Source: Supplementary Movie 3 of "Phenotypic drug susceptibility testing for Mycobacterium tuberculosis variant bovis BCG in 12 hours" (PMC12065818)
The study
The authors load mycobacteria into microchambers (50 × 60 × 1 µm) of a microfluidic chip, supply medium with or without an antibiotic, and film growth by time-lapse phase-contrast microscopy. Constrictions down to 300 nm at the end of each chamber keep cells in while medium flows over them. Growth rate is calculated from the total cell area per chamber.

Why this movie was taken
It belongs to the bedaquiline tests. It shows wild-type Mycobacterium smegmatis NCTC 8159 at 37 °C, given bedaquiline at 2.5 mg/L (50 times the MIC measured in plates) through fluorinated ethylene propylene (FEP) tubing. The drug was added after 1 h; before that the medium was drug-free. Single panel, 100X objective, phase contrast without any fluorescent marker; cells appear dark. The printed clock runs from 00:00 to 09:00, read as hours:minutes. A tiny yellow label under it is unreadable. Scale bar 5 µm.

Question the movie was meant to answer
How do the growth and appearance of the cells compare before and after bedaquiline is added, over the hours filmed?

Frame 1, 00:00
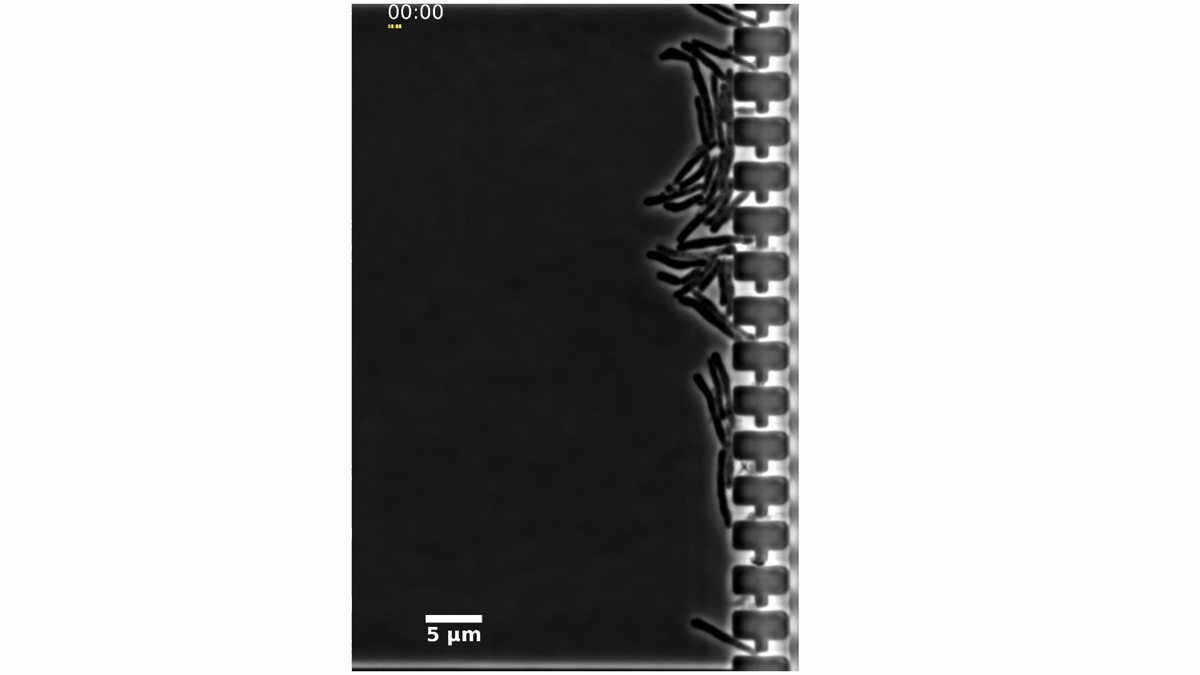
These are *Mycobacterium smegmatis* rods, each bounded by a waxy mycolic-acid envelope. Mycobacteria are known to elongate by inserting new wall near their poles, usually faster at the older pole, and to divide by a septum; daughters often stay side by side or snap into a V. At 37 °C in rich medium this fast-growing species typically doubles in about three hours. Growth is paid for with ATP, much of it from respiration: electron transport pumps protons out, and ATP synthase uses their return. Bedaquiline binds the synthase's membrane rotor (c subunit) and blocks that step. The experiment asks how soon, and how completely, growth falters once the drug arrives after 1 h, since cells may draw on ATP reserves and on glycolysis for a while.

For now the cells are drug-free. A few dozen rods, mostly about 3–6 µm long, lie against the constrictions, where loading flow probably carried them, leaving most of the chamber empty for growth. Most are dense and smoothly outlined, so they look intact. One is not: between two dark rods of the slanting group lies a pale, grainy rod, probably a lysed ghost, so a little cell loss predates any drug. Some tips reach into the gaps and look paler, probably an optical effect there rather than lost contents. One frame cannot show growth; the coming hour provides each cell's own baseline.

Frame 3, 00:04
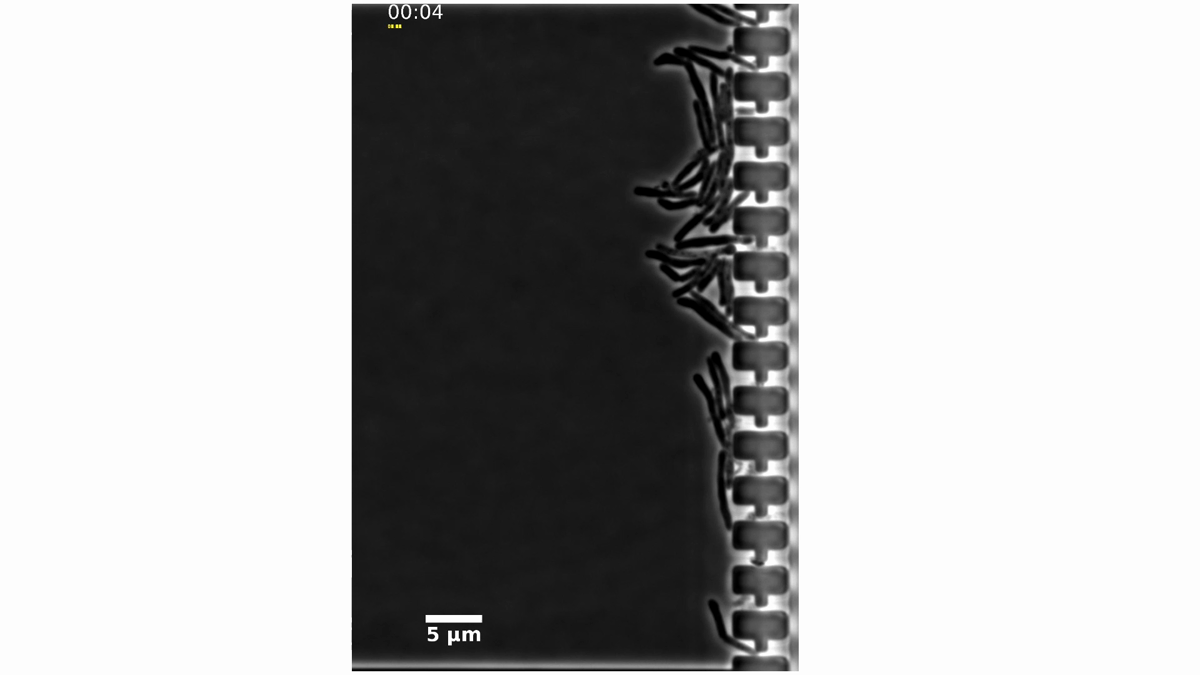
The rods are mainly settling and being rearranged. Four minutes is only about 2% of a three-hour doubling, so a 5 µm cell should lengthen by roughly 0.1 µm, too little to read here. Yet the most exposed rod of the upper cluster has swung, its free tip shifting by about 1 µm, and the isolated rod at the chamber's far end has turned steeply about the end lodged near a gap. *M. smegmatis* has no flagella, so neither move is swimming; medium flow or release of packing strain probably pivoted loosely held cells.

The isolated rod now looks kinked, its outer part turned more than its anchored part. That could be bending, or a sudden hinge at a completed septum, as in the known V-snapping division; no separation is resolved, so I would not count it as a division. Most other rods kept their places, outlines and density, with no visible lysis. This is still drug-free baseline, and these movements say nothing yet about growth rate.

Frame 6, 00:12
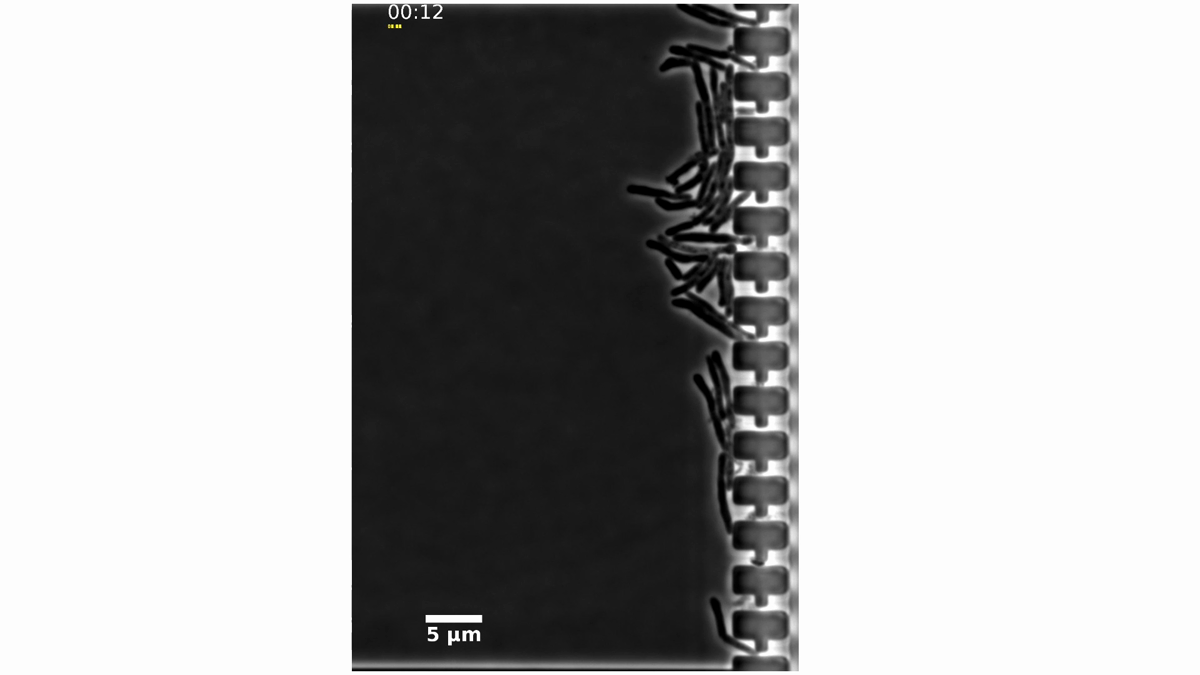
The drug-free cells are still loosening their packing, mostly in one early burst. Within the first four minutes the upper cluster's exposed rod slid about 0.6 µm into the chamber and its neighbours splayed apart. In the lower cluster an outer rod swung by nearly 1 µm, while the rods beside it realigned. Both clusters then held almost still, as rods beside the chamber's near end shifted further into view.

At the assumed three-hour doubling, eight minutes should add only about 3%, or 0.15 µm to a 5 µm rod. Growth therefore cannot account directly for these jumps, although it could build strain that poorly anchored cells release suddenly. Flow could equally dislodge them. The isolated rod at the far end kept its kink without visibly separating, so the bend is stable but does not settle whether a septum lies there. The rods remain dense and intact, with no clear division or lysis.

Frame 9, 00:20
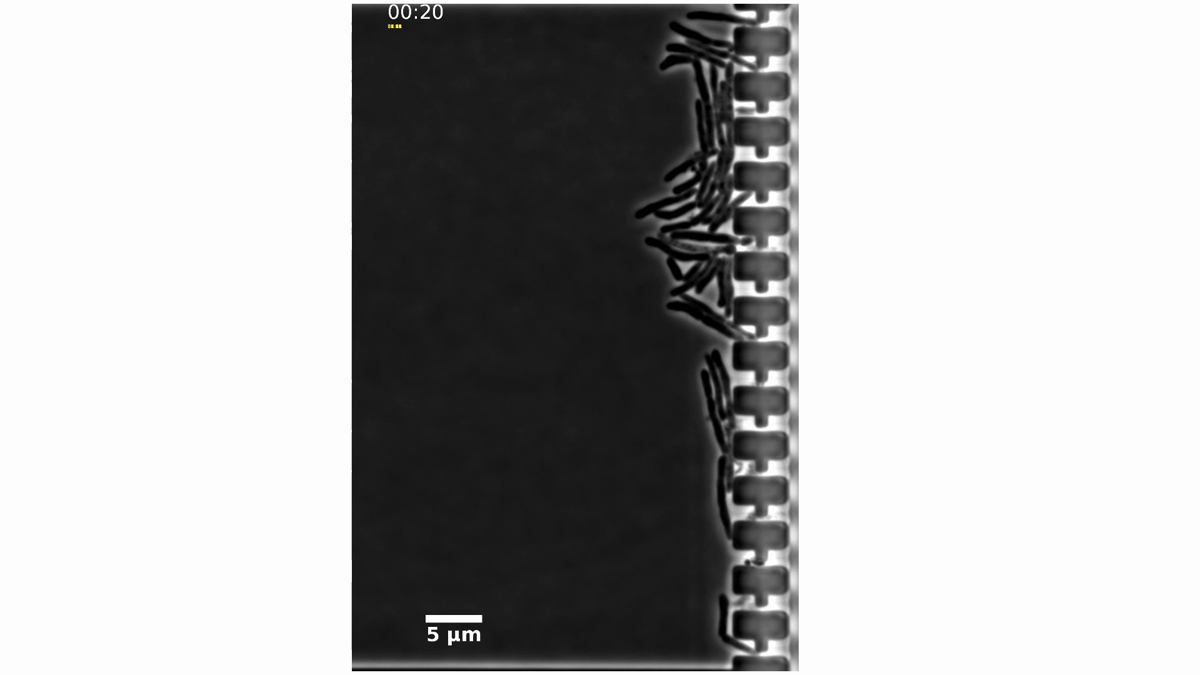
The drug-free cells are now closing up rather than splaying. By 00:16 the upper cluster's exposed rod swung its free tip about 2.5 µm and came to lie alongside its neighbour. By 00:20 the lower cluster's outer rod had swung back almost 1 µm against the rod beside it, while rods at the chamber's near end shifted and another came into view. Closing an angle is the opposite of V-snapping. Flow toward the constrictions probably pressed loose cells inward, and their waxy, adhesive envelopes may help them stay side by side.

The isolated far-end rod also folded its outer part flat against the constriction wall while its lodged end barely moved. I earlier called this bend stable, but it has sharpened, making a flexible joint, perhaps a septum, more plausible; bending by flow remains possible and no gap is resolved.

The rods stay dense and unlysed, with any elongation still too small to separate from repositioning.

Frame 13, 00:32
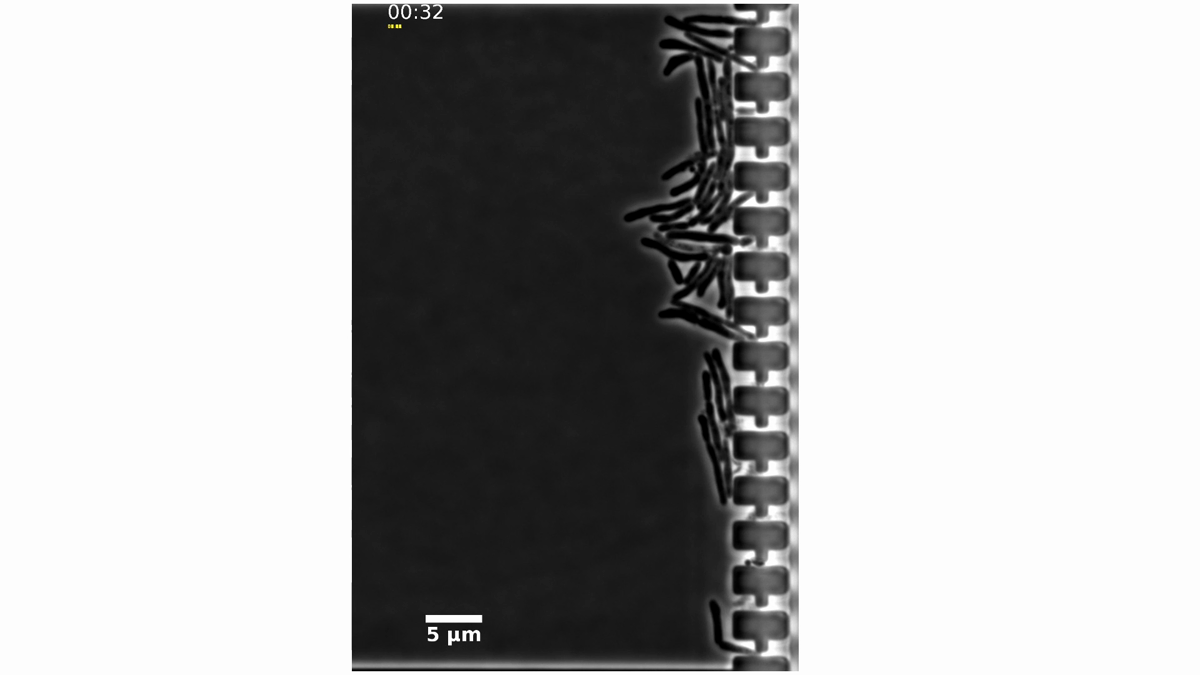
The cells are still drug-free, and elongation is now emerging from the shuffling. In the slanting group, one long curved rod that can be followed from end to end has grown from about 6.3 to 6.6 µm in these 12 minutes, and from about 5.8 µm at the start, roughly the pace of a three-hour doubling. The upper cluster's leading tip advanced about 1 µm in small, regular steps, and the lowest slanting rods moved out about 0.7 µm in the same way. Several elongating cells braced against the constrictions could add up to such advances, though slow sliding could contribute.

The long rod below the lower pair instead slid about 3 µm after 00:24, with little change in length, until it overlapped the pair. That is passive transport, probably by flow. Meanwhile the pair's outer rod acquired a kink and a faint notch. It may be hinging at a septum, or simply be bent by its new neighbour. The isolated far-end rod swung its outer part off the wall again but stayed bent, again suggesting a flexible joint. No rod visibly lyses.

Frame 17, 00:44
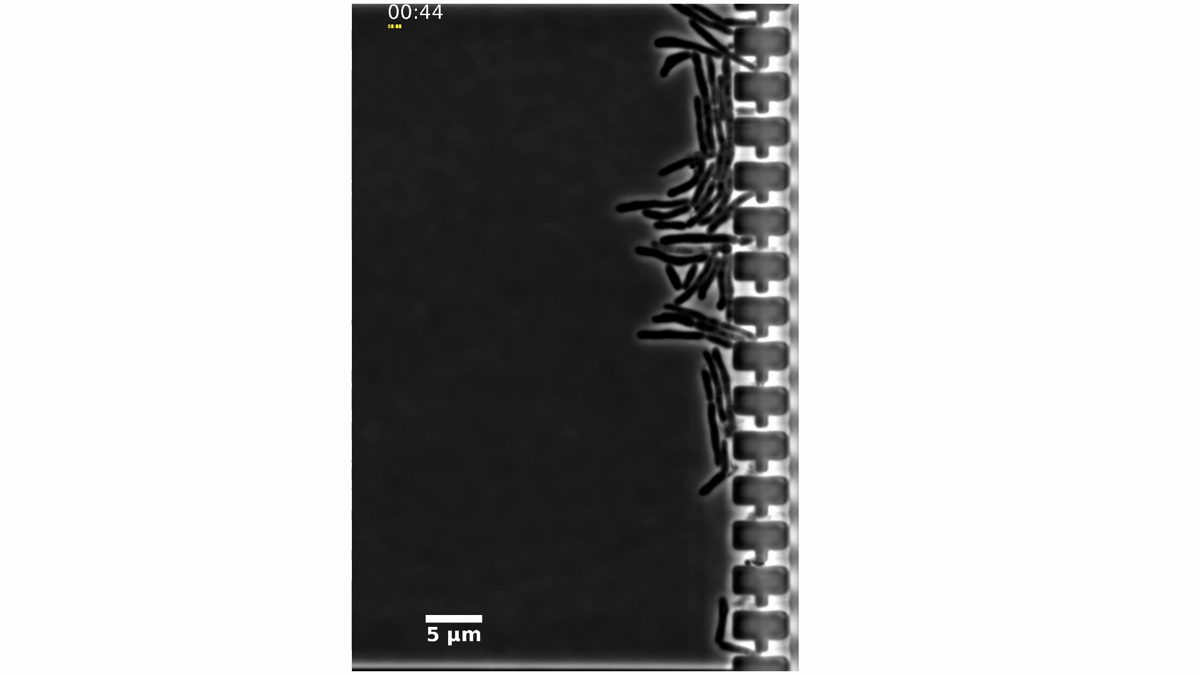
The drug-free colony keeps creeping into the chamber while one loosely held cell appears to change place. The long rod that had slid up against the lower pair, about 8 µm long and itself kinked since about 00:36, vanished from the lower group between 00:40 and 00:44. In the same step a rod of similar length, with a joint in a similar position, appeared beneath the slanting rods of the upper cluster. They are probably the same cell, moved by flow. If so, its two parts travelled together, so they are still attached, perhaps as sisters across a septum. The notched outer rod of the pair stayed where it was.

In those same four minutes another rod, which had lain behind the departing one along the constrictions, bent sharply, its last 3 µm swinging out by roughly 50°. This is the best candidate so far for V-snapping, in which the outer wall tears on one side of a finished septum. Drag from the departing neighbour could also have bent it, and no gap is resolved.

The exposed tips advanced steadily by roughly 0.5–0.8 µm over 12 minutes, and the traceable curved rod reached about 6.8 µm, strengthening the case for elongation as a pre-drug baseline. The cells remain dense, without new visible lysis.

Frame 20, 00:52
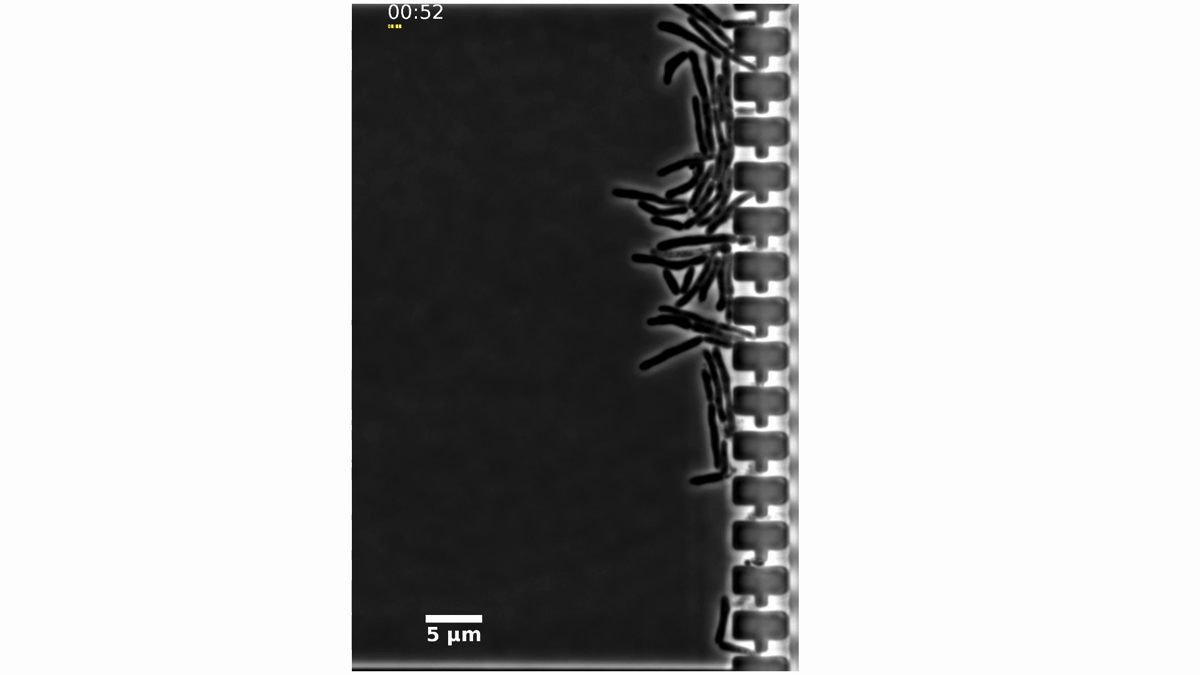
Cells at two bent joints open further, which makes finished septa more likely there, though neither pair visibly separates. In the 8 µm rod that I think was carried up to the slanting group, the outer 5 µm barely moved for four minutes. It then swung by about 25° while the inner part kept its place, so the joint itself flexed. The sharply bent rod in the lower group turned out by roughly another 30°, mostly in the first four minutes, and now stands nearly at right angles to its partner. Jumps at a fixed hinge fit V-snapping, in which residual outer wall holds sisters together; in other work *M. smegmatis* sisters snap within about 10 ms [PMC4999543], so a snap would show here as a single step between frames. Flow or release by neighbours could also turn them.

By contrast, the leading rod of the upper cluster tilted steadily, as if pushed by cells elongating behind it.

The pale, grainy rod between two dark ones is unchanged. If it is a lysed ghost, its loss predates bedaquiline and should not be blamed on it.

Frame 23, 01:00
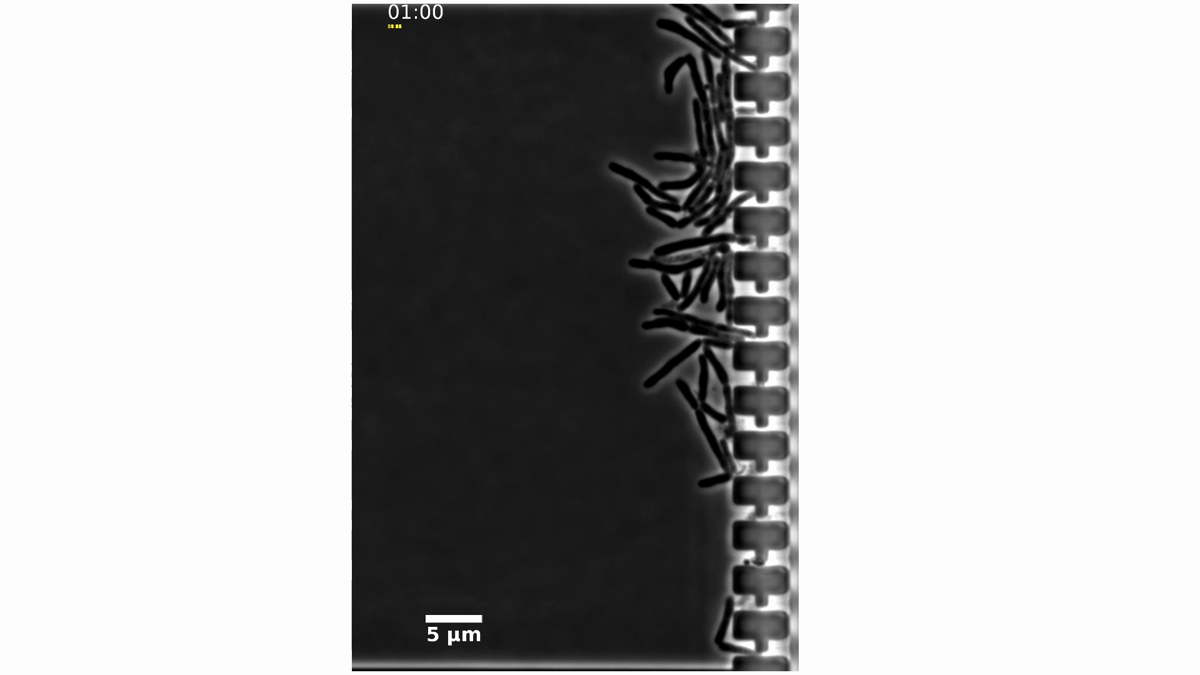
The last drug-free interval gives the clearest sign yet of a division in progress. In the lower group, the middle of three rods lying side by side was nearly straight and about 6 µm long. It is now bent by about 50° at one sharp joint, with its two arms still touching and their combined length unchanged. That fits V-snapping, in which turgor probably stresses the outer wall over a finished septum until it tears on one side. The elbow pushed the outer rod away from the constrictions, turning it by about 20° and moving its free tip about 2.5 µm. Flow that presses cells toward the gaps would not easily do this.

The slanting pair opened roughly another 13°, and the upper cluster's exposed rods tilted together by about 20°. The movie records nothing at 00:56, so these moves fall in one step and a shared flow pulse, for example from the medium change, may have added to the push of elongating cells. The pale rod stays grainy, consistent with a ghost.

Bedaquiline is only now due to be added, so this is baseline: the cells enter treatment growing. The traceable curved rod has lengthened from 5.8 to about 7.1 µm within the hour, matching a doubling time near three hours.

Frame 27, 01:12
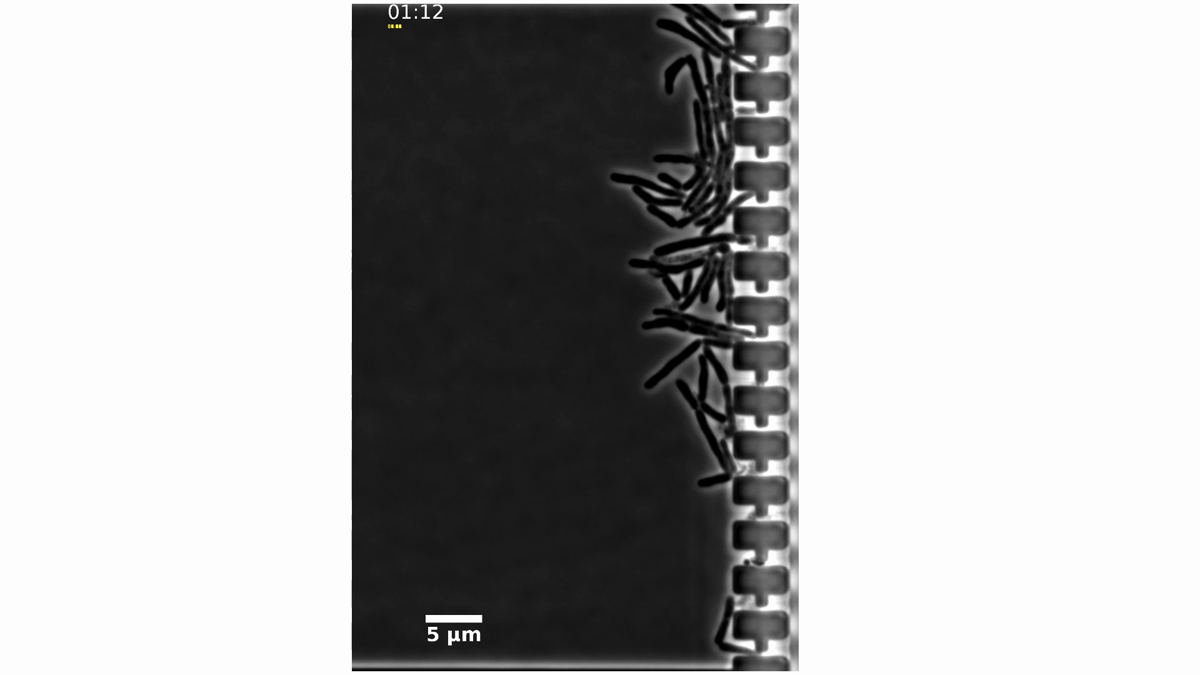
Growth already halts within these first 12 minutes after the scheduled switch to bedaquiline, while a division begun earlier is apparently still finishing. At the pre-drug pace the colony should have gained about 5% in area, a change large enough to see, yet its area is unchanged after 01:00. The curved rod and the lowest slanting rods had been advancing by about 0.25 µm every four minutes up to 00:52; their tips now stand still. Drug entering fast and blocking ATP synthase would explain this, but so abrupt a stop could owe something to the medium change itself.

In the upper cluster, a smoothly hooked rod held its curve until 01:04. By 01:08 its outer 2–3 µm had swung by about 30° at one sharp joint, with both parts still touching. This fits V-snapping, though release by a neighbour could also bend it. It would not show that the synthase still works: a finished septum can probably tear its outer wall under existing turgor, without much fresh ATP. Only after that bend did the leading rod nearby pivot, its free tip swinging about 2 µm by 01:12.

By 01:12 pale, grainy material appears beneath the curved rod, next to the old ghost. It is probably a displaced piece of that ghost, though a second damaged cell is possible.

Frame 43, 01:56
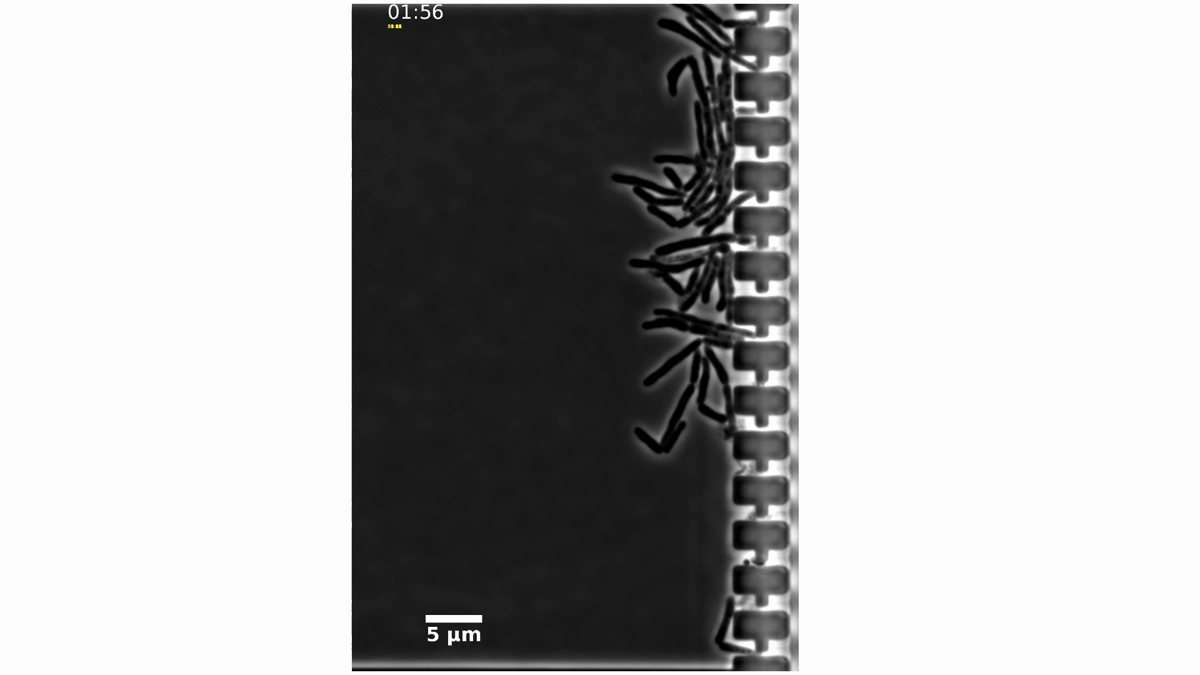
The colony has stayed at a standstill for nearly an hour. At a three-hour doubling, a 5 µm rod should gain about 0.9 µm in 44 minutes, yet the tips of the slanting group hold their places to within about 0.1 µm, the curved rod stays near 7 µm, and the colony's area matches that at 01:00. Before treatment tips advanced 0.5–0.8 µm in 12 minutes. No joints visibly snapped open from 01:12 to 01:48 either. Jamming is unlikely, because free tips face empty chamber. Blocked ATP synthase probably leaves too little energy for polar wall synthesis: in acetate-grown *M. smegmatis*, 30 minutes of bedaquiline cut ATP by more than 90% without loss of viability [PMC6606801]. Reserves and glycolysis evidently did not carry growth on here. A lasting effect of the medium change itself cannot be excluded.

Between 01:52 and 01:56, the lowest outer chain swung several micrometres away from the constrictions and folded at its joint. This sudden move is probably passive, through a flow disturbance or lost anchorage, and does not indicate resumed growth. The rods remain dense without new lysis: arrest, so far, not visible killing.

